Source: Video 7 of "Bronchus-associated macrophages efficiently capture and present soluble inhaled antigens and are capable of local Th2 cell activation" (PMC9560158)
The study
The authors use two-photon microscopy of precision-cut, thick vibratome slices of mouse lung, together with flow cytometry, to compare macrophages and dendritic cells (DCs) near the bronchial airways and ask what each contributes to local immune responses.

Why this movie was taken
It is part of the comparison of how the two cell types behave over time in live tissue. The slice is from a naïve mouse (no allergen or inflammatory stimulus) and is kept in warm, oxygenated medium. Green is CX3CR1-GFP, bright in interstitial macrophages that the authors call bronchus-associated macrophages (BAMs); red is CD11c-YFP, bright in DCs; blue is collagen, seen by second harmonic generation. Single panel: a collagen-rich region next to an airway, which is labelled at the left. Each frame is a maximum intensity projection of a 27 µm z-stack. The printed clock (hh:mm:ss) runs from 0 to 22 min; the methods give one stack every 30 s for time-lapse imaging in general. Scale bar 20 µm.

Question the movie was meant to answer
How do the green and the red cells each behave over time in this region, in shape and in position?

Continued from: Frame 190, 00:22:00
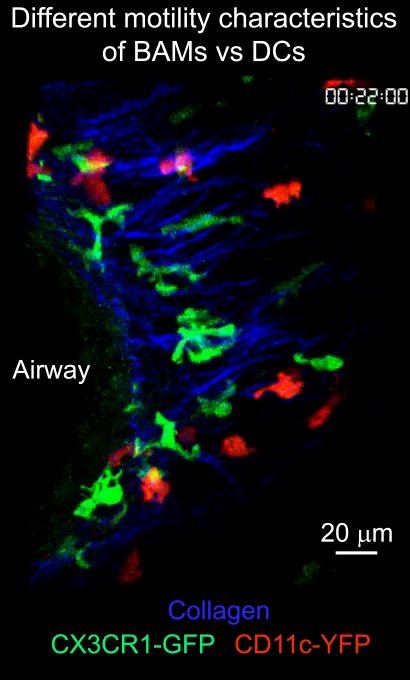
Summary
The connective tissue around this uninflamed airway holds two antigen-presenting cell populations that cover space differently. At 0:00, BAMs sat branched among the collagen fibres, while DCs lay among them and farther out. By 1:30, DCs were crawling: they pushed out a front, squeezed past fibres and drew in the rear, probably by actin protrusion and myosin contraction. One crossed a collagen bundle by 3:00 and, most simply, the same cell had crossed back by 7:30, while the collagen stayed in place. Many DC runs lasted a minute or so, reaching about 25 µm in one minute (7:30), then gave way to pausing, reshaping or reversal (8:30, 13:30). The lower-edge DC was more persistent, heading back wallward for over five minutes. Headings were not shared. Some DCs overlapped BAMs and left within minutes (4:30, 19:00), one BAM was overlapped for about six minutes (15:30 to 21:30), and one dim DC stayed against a BAM throughout. Between 20:30 and 22:00 two DCs with competing ends each abandoned one. Most BAM bodies kept their places; BAMs instead extended, thinned and withdrew processes, most actively at the airway wall. Such probing fits local surveillance, and DC crawling fits wider patrol.

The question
The movie answers this clearly for this region and duration. BAMs reshape locally around fixed bases: the centres of the central, outer and upper-wall BAMs stay within a micrometre or so between 0:00 and 22:00. Most DCs change shape and position: the upper DCs redistribute between 0:00, 6:30 and 10:30, and the lower-edge DC ran about 75 µm wallward between 12:30 and 18:00. Fixed BAMs and collagen, which shifts by less than 1 µm, rule out slice drift. Exceptions exist: some DCs mainly reshape, and the dim DC beside the lower branched BAM never leaves, though it fades from view twice. The flattened depth makes identities and contacts uncertain. One slice over 22 minutes cannot exclude slow BAM relocation or show antigen transfer.

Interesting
First, the DC in the outer sparse collagen changed shape repeatedly yet ended only a few micrometres from its start. It may be locally sampling or a different subset, since CD11c is not exclusive to DCs. I am confident of the low net travel, not its cause. Tracking in three dimensions, then staining the same cells for subset markers, would test this.

Second, the wall BAM lengthened a process along the airway wall at about 3 µm per minute, to roughly 45 µm by 10:30, then lost it by 16:30. It may survey the epithelial border. The tip withdrew step by step toward the body, so retraction is likely, though a depth shift is possible. An upper BAM likewise lost a thin process by 10:30 and regained it by 20:30. Labelling epithelium and adding inhaled fluorescent antigen would test surveillance.

Third, DC encounters with BAMs ranged from short passages to one lasting all 22 minutes. They could allow exchange or be overlap at different depths; I am unsure. In fixed slices of naïve mouse lung, 20 to 40% of CD103+ DCs directly touched one interstitial macrophage subset around vessels and airways [PMC5964136], so true contact is plausible. Unprojected stacks, comparison with randomised tracks and antigen-loaded BAMs would distinguish these.

